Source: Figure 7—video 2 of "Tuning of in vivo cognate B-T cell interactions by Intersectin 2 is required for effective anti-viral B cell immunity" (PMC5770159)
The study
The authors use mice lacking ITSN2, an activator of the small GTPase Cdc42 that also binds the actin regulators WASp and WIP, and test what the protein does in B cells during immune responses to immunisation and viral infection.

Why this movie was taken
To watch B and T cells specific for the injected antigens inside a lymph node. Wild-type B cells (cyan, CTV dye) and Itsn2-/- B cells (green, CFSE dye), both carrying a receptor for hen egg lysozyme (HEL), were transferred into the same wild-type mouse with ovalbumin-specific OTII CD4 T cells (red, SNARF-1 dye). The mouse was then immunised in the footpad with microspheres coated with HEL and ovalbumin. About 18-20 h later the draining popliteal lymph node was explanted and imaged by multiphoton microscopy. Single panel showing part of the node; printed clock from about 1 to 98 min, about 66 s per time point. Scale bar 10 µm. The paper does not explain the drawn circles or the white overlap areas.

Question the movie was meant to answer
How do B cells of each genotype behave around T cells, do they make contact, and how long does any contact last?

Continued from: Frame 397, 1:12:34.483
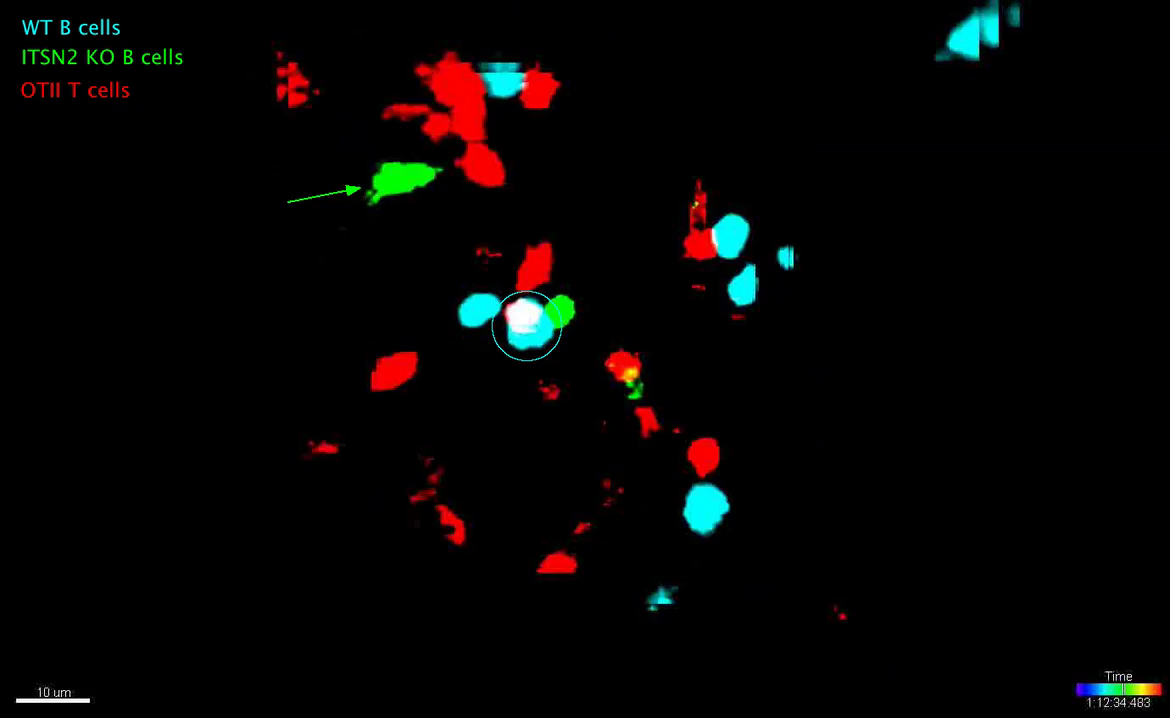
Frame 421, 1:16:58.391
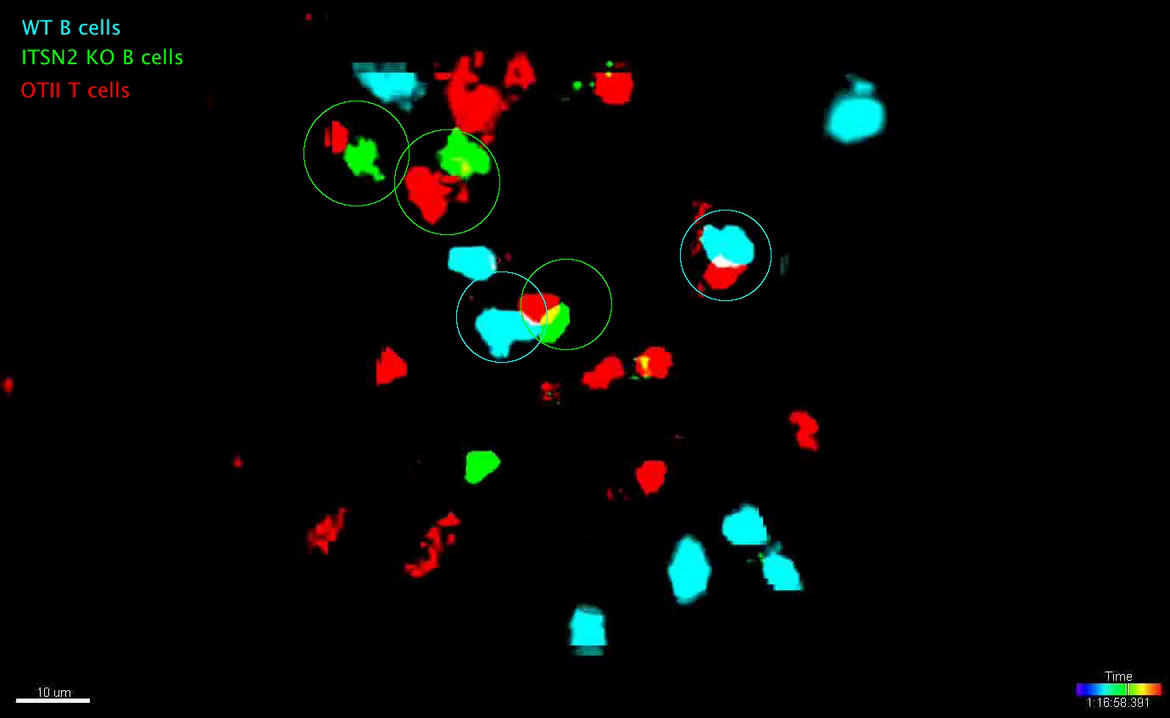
The knockout that had waited beside the central wild-type B cell now gains access to its T cell. For over three minutes it abuts only the wild-type cell, while the T cell shifts around that partner and their overlap narrows to a flat face. By 1:16:58 the T cell overlaps both B cells, and the wild-type cell holds on by a narrow extension. B cells of both genotypes can thus share a T cell, probably competing for CD40L and cytokines, though this cannot show how help is divided.

The arrowed knockout's polarisation was productive: it reaches a T cell by 1:14:46, overlaps it broadly a minute later and now has a smaller overlap, perhaps with a different T cell from below. Contact has therefore recurred for about two minutes, with unproven partner identity. Another knockout lies close to T-cell material without clear overlap.

The right-hand wild-type conjugate persists as its T cell moves around it, at first between two B cells. The lower wild-type cell touches T-cell material only briefly, and several wild-type cells there are now unpartnered.

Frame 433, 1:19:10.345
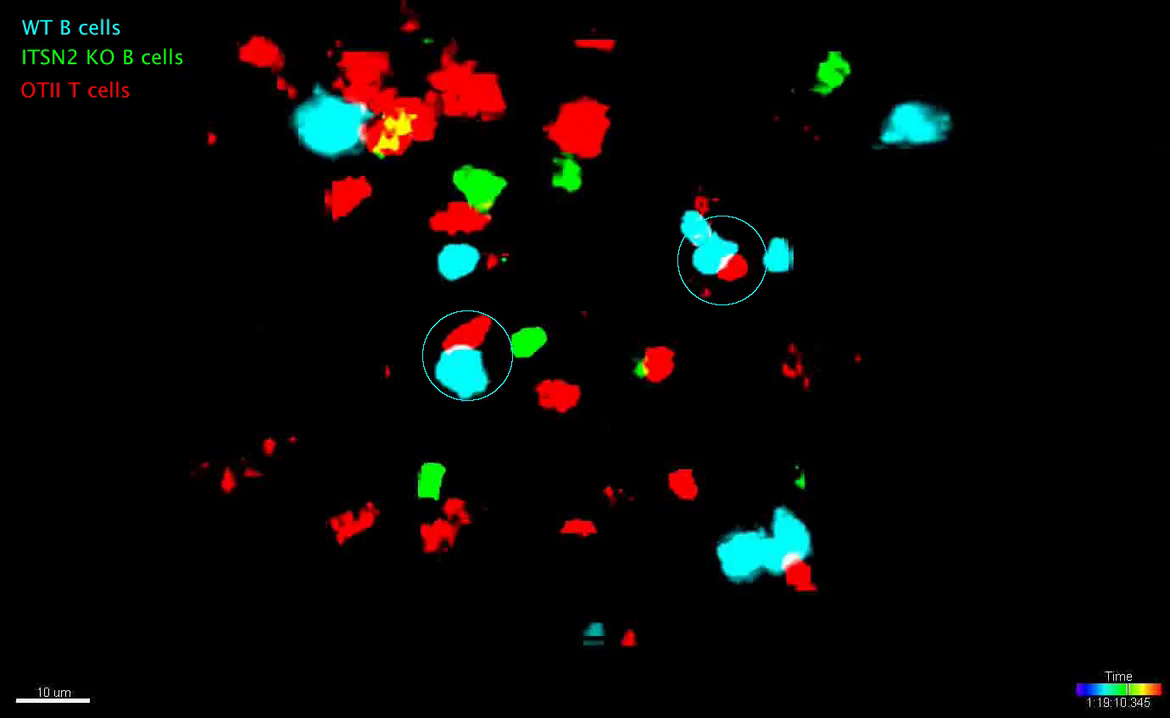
The wild-type B cell keeps the shared T cell and the ITSN2-deficient rival loses it. At 1:18:04 the T cell bridges the two with only a small overlap on each side. A minute later it is stretched over the wild-type cell along a broad face, while the knockout sits a few micrometres away. All three shift the same way, so the wild-type cell may have towed its partner off. Stronger adhesion or more peptide–MHC could decide such a contest, but one T cell's choice cannot separate them.

The upper knockout's contact peaks at near-complete overlap, then shrinks to a sliver, so it is loosening after about four minutes of recurrent contact. Other knockouts remain engaged: a small profile keeps touching its T cell, and patchy knockout signal now overlaps a T cell that also meets a large wild-type B cell, though stacking in depth could explain this.

The right-hand wild-type pair persists beside a newly arrived wild-type cell, and one lower wild-type cell regains T-cell contact.

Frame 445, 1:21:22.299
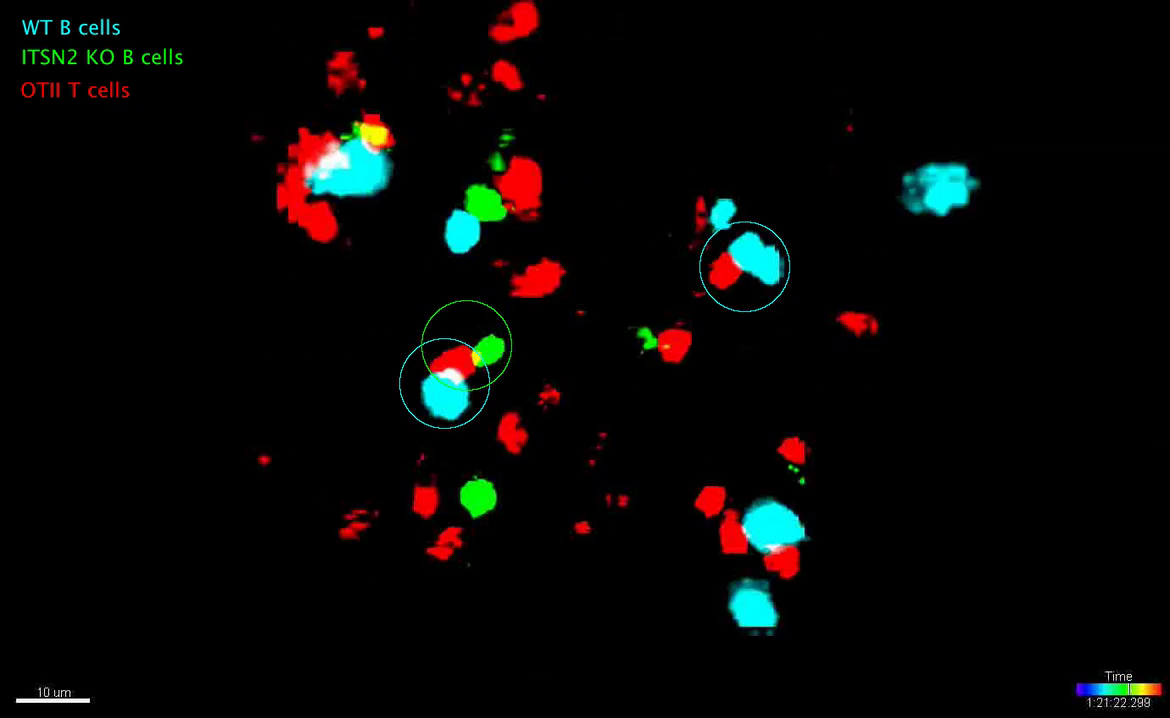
The ITSN2-deficient rival regains the shared T cell without displacing the wild-type B cell, so its loss in my last note was only a brief interruption. At 1:20:16 the wild-type cell stretches toward the T cell, keeping a broad overlap, while the knockout touches the T cell's far edge. A minute later the knockout overlaps that edge slightly, and the wild-type cell has rounded up but kept its face. With the two B cells at opposite ends, the T cell may divide its help; smaller overlap need not mean weaker signalling.

Other knockout contacts are fleeting. The upper cell separates from its T cell by 1:20:16, then abuts both a wild-type B cell and another T cell. The lower one extends a narrow process to a T cell, then withdraws and rounds up within a minute, so it can protrude but does not hold on here.

The right-hand wild-type cell keeps its T cell as it moves around it, now with little overlap. Of the lower wild-type cells, one touches T cells and the other moves away unpartnered.

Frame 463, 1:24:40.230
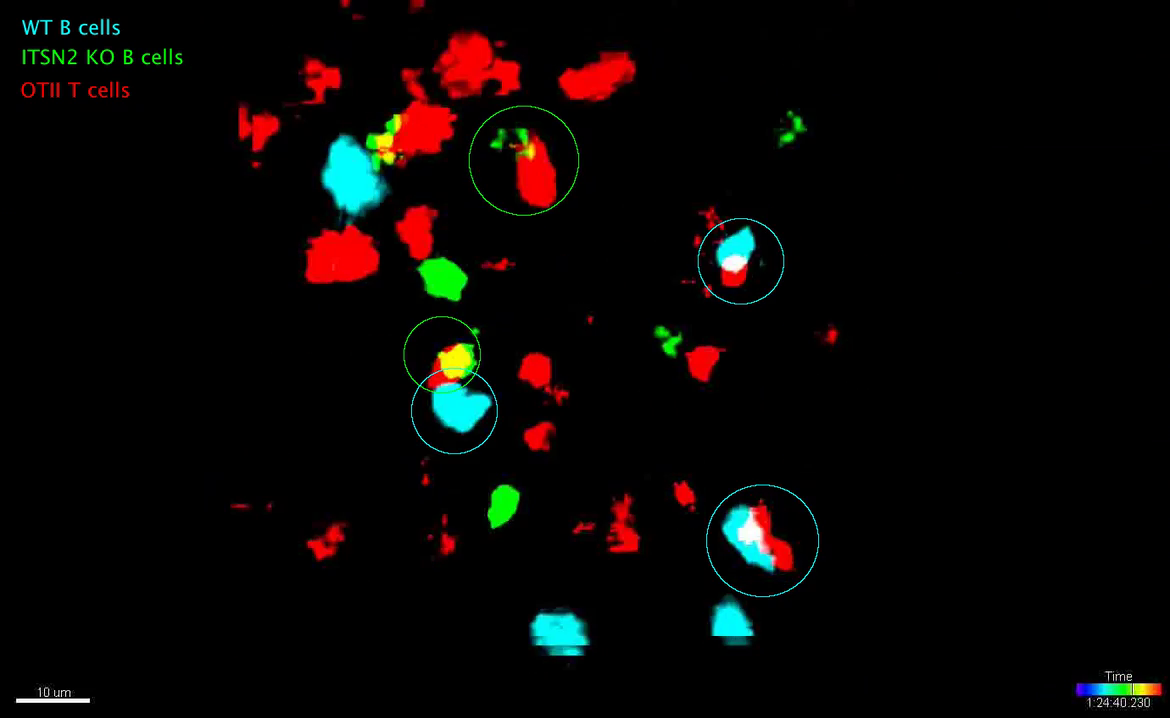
The shared T cell's apposition shifts from the wild-type B cell to its ITSN2-deficient rival. At 1:22:28 the T cell lies mostly over the wild-type cell while the knockout abuts it. A minute later it is held between the two, with the wild-type cell elongated. Now it almost wholly overlaps the knockout, and the wild-type cell only touches it. The knockout has stayed in contact for over four minutes since regaining it, so it can compete for help, although some of the new overlap may be stacking in depth.

A similar exchange happens above: the wild-type cell loses its T-cell overlap after 1:22:28, as patchy knockout signal comes to overlap T-cell material there. The arrowed knockout profile reaches a T cell by 1:23:34 and keeps a small overlap. The small right-hand knockout profile finally separates, by about 1 µm, after staying at a T cell for about 11 minutes, one of the longest knockout contacts here. Two T cells lay beside it early on, so its partner may have changed, but retention without ITSN2 is not always brief.

The right-hand wild-type pair persists. The lower wild-type cell goes from touching several T cells to lying along one elongated T cell, probably a consolidating contact.

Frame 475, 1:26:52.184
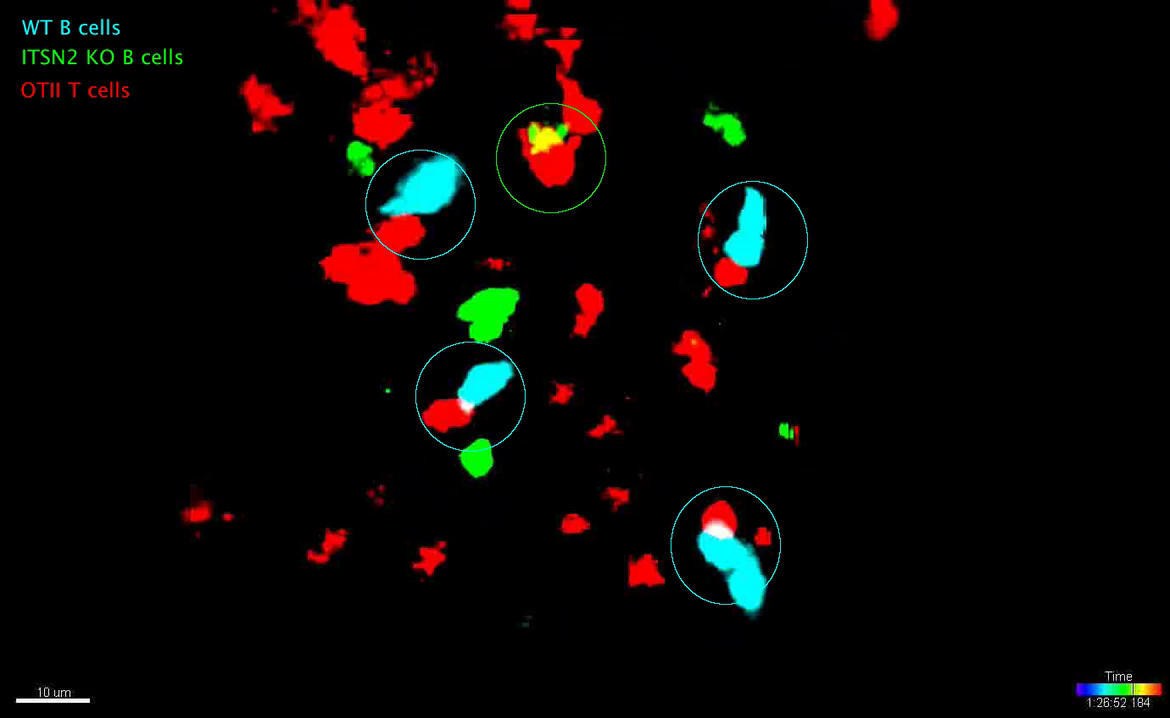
The wild-type B cell keeps the contested T cell, and its ITSN2-deficient rival comes away after roughly four to five minutes. By 1:25:46 the T cell lies along a flat face of the wild-type cell while the knockout sits apart, so the near-complete overlap in my last note was not a lasting capture and may have been partly stacking in depth. The released knockout then merges in outline with another knockout. The wild-type cell now elongates and holds the T cell by one end, as if leading it.

The upper wild-type cell overlaps a T cell below it by 1:25:46, then keeps only an edge contact, while the patchy knockout beside it loses its T-cell overlap. Not all knockouts let go: the upper circled one has stayed with T-cell material for over three minutes, and its overlap has grown.

The right-hand wild-type pair persists with a narrower contact. The lower pair also holds as its T cell shifts to the B cell's end, with another wild-type cell probably pressed behind.

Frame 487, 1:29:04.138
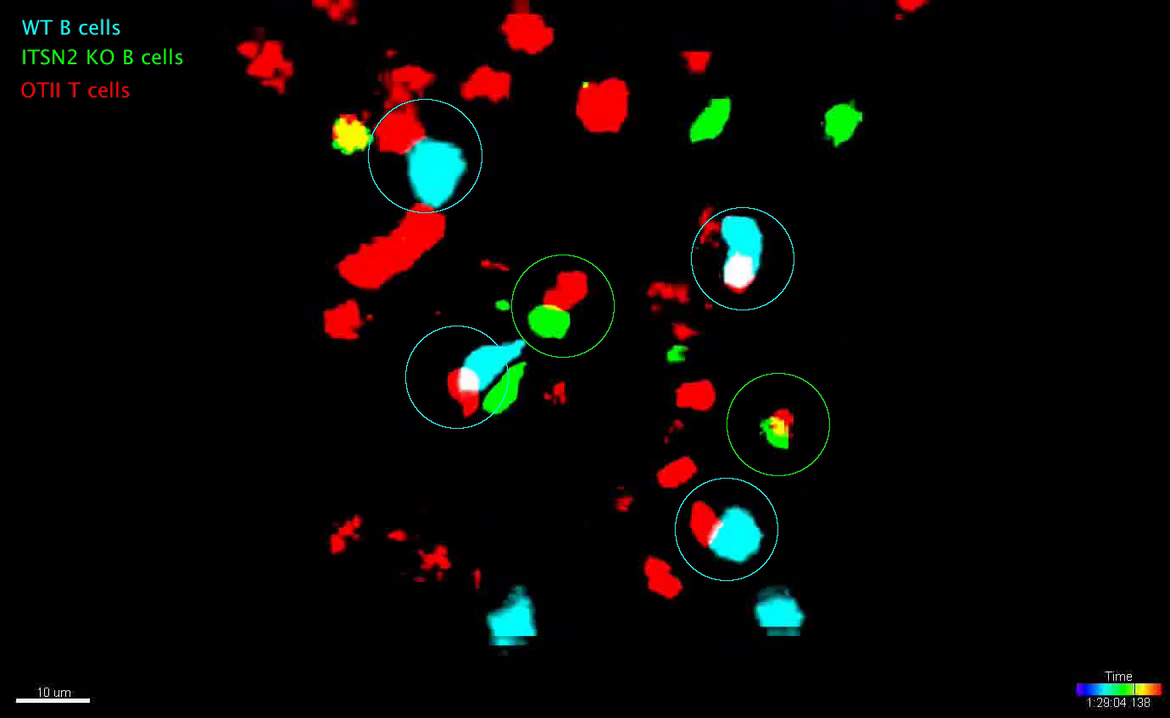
The wild-type B cell again keeps the contested T cell, while a second ITSN2-deficient B cell gains it only briefly. The earlier rival stays above, joined to another knockout; this one has come up from below, moving about 5 µm in the last minute before contact. At 1:27:58 the T cell is sandwiched, overlapping both B cells. By 1:29:04 its overlap with the wild-type cell has broadened, while the knockout has stretched out alongside its rival, just clear of the T cell. A knockout can therefore still reshape and attach; the loss looks like weak retention or competition.

The upper knockout also lets go after about four to five minutes, abutting its T cell and then leaving only a speck. Yet T cells keep engaging others: one knockout just above the central pair gains a narrow contact, and a small right-hand profile gains overlap. The patchy upper-left knockout is almost wholly overlapped, so stacking in depth is likely.

The right-hand wild-type pair persists with broader overlap. The lower pair also holds as its T cell slides to a new face, while the wild-type cell pressed behind leaves. The upper wild-type cell now touches T cells at both ends, probably after changing partners.

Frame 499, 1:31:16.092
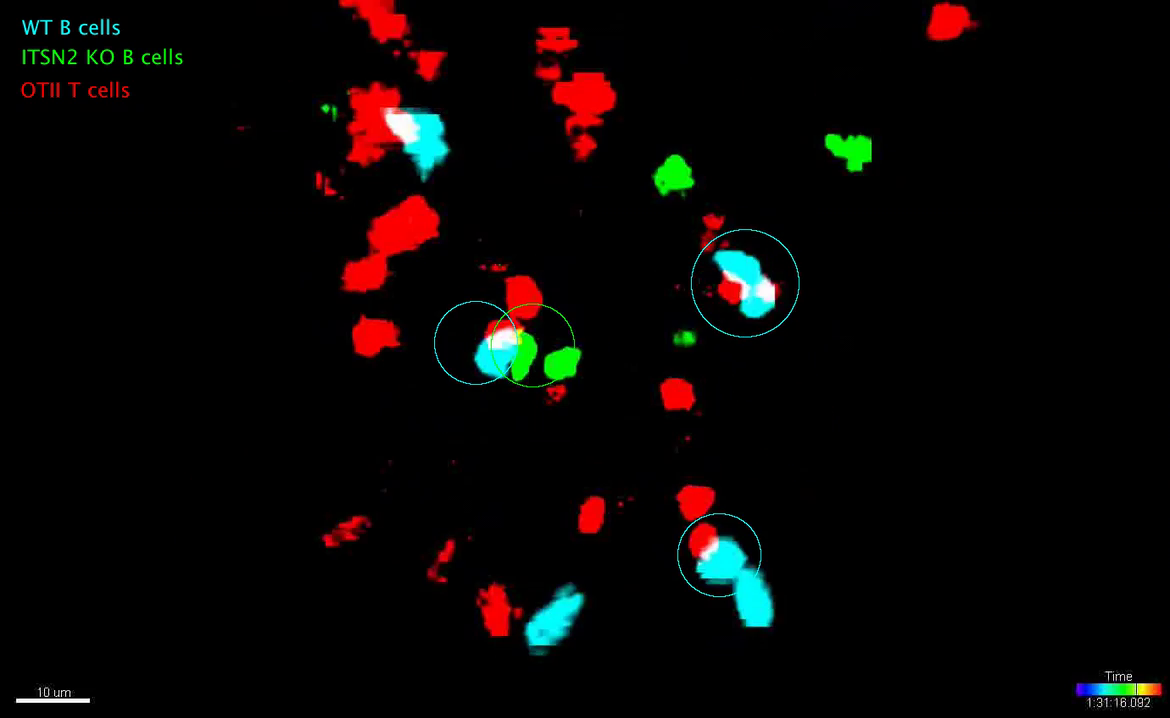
The central ITSN2-deficient B cell strengthens its T-cell contact, then loses it, while the wild-type B cell beside it keeps T-cell contact. By 1:30:10 the knockout's narrow contact has become a broad overlap. A minute later one knockout lies a few micrometres clear and another, pressed against the wild-type cell, touches T-cell material only at its tip. These are probably the same two knockouts, though they could have exchanged places. The wild-type cell rounds up, and T-cell contact shifts from its far side to the face near the knockouts. Its T cell may have crawled round, or it may have taken the one the knockout released; only the second would be direct competition.

The small right-hand knockout disappears and its T cell remains, so detachment or departure from the imaged volume could explain the loss. The patchy knockout fades to specks, probably for the latter reason.

The other wild-type contacts persist. The upper cell broadens its contact with one T-cell cluster as it loses the T cell below, and the right-hand T cell now lies across its partner.

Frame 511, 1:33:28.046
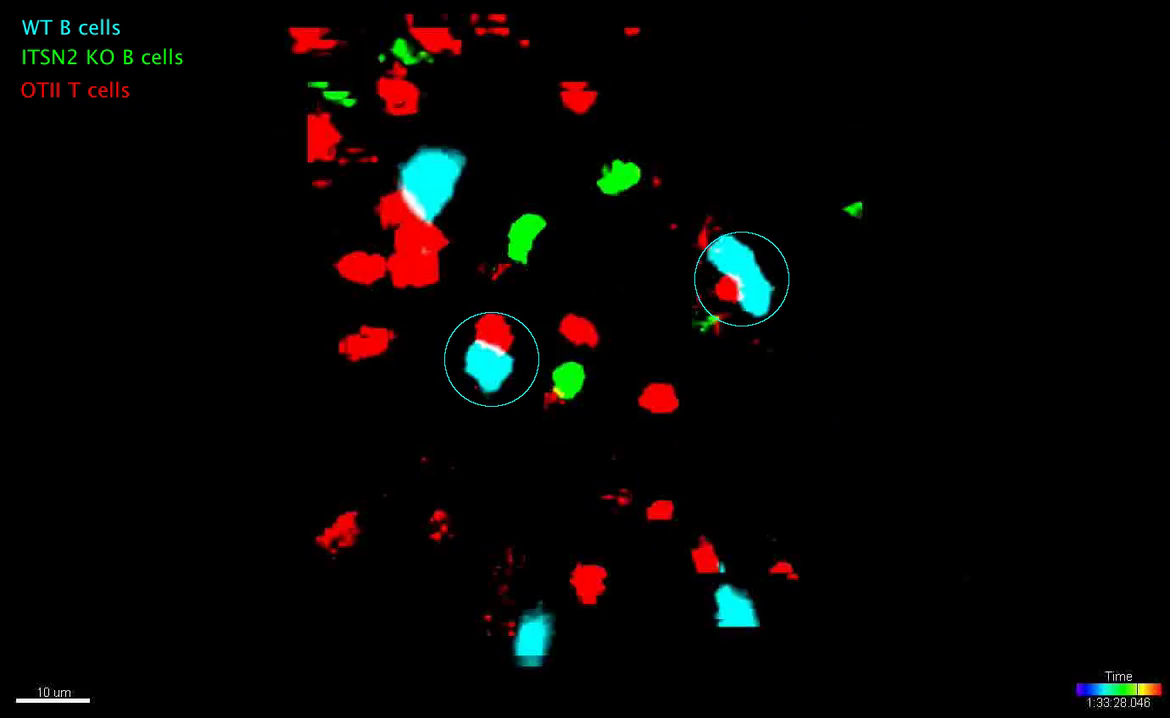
The central wild-type B cell consolidates its contact while the ITSN2-deficient B cell beside it leaves. By 1:32:22 that knockout has moved several micrometres and overlaps a second T cell with its trailing end; a minute later it has moved on at a similar pace and a clear gap separates them. It can migrate and engage, but does not hold. As the two B cells had different T-cell partners, this weakens direct competition as the cause. The wild-type pair now shares a broad, flat face.

Higher up, another knockout abuts a T cell at 1:32:22 and is alone a minute later. The knockout below the central pair keeps touching T-cell fragments.

The upper wild-type cell changes partners: it touches a T cell below with its tip, loses overlap with the old cluster, then forms a broad face with the T cells below. The right-hand wild-type contact persists, though narrower. Wild-type engagement also fails: the lower left cell meets a T cell only briefly, and the lower right pair is lost, with a B-cell speck beside a T cell suggesting departure in depth.

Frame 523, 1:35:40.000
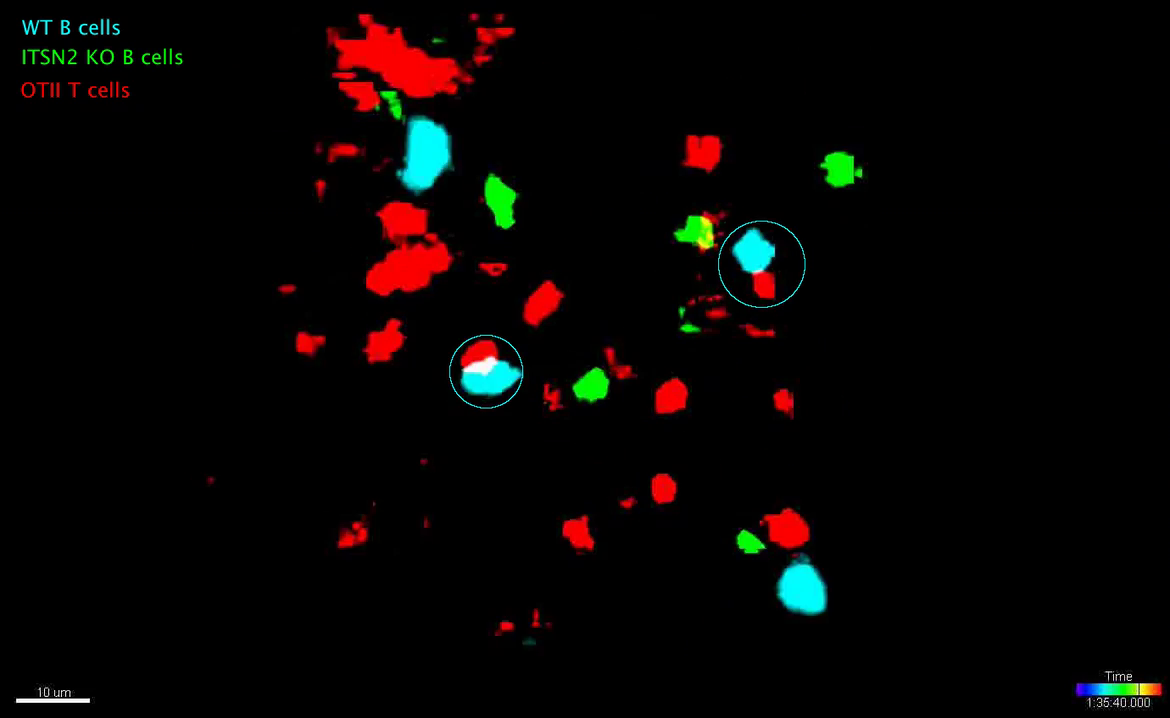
The ITSN2-deficient B cells again find T cells but mostly fail to keep them. At lower right, a small knockout profile broadly overlaps a T cell at 1:34:34, then lies apart a minute later while the T cell remains, so this contact lasted about two minutes at most. The knockout below the central pair also comes off its T-cell fragments. A third knockout migrates at roughly 7 µm per minute, extends a narrow process toward T-cell material near the right-hand wild-type pair, and now overlaps it. Searching and protrusion therefore still work, and the failure more likely lies in retention.

The central wild-type B cell stays attached: its face narrows, then broadens as the cell spreads sideways against its T cell, probably through actin remodelling. The right-hand pair also persists, with the T cell moving beneath its partner and the contact narrowing.

The upper wild-type cell, however, loses its new T-cell face within about a minute and pulls away, so that partner change did not consolidate.

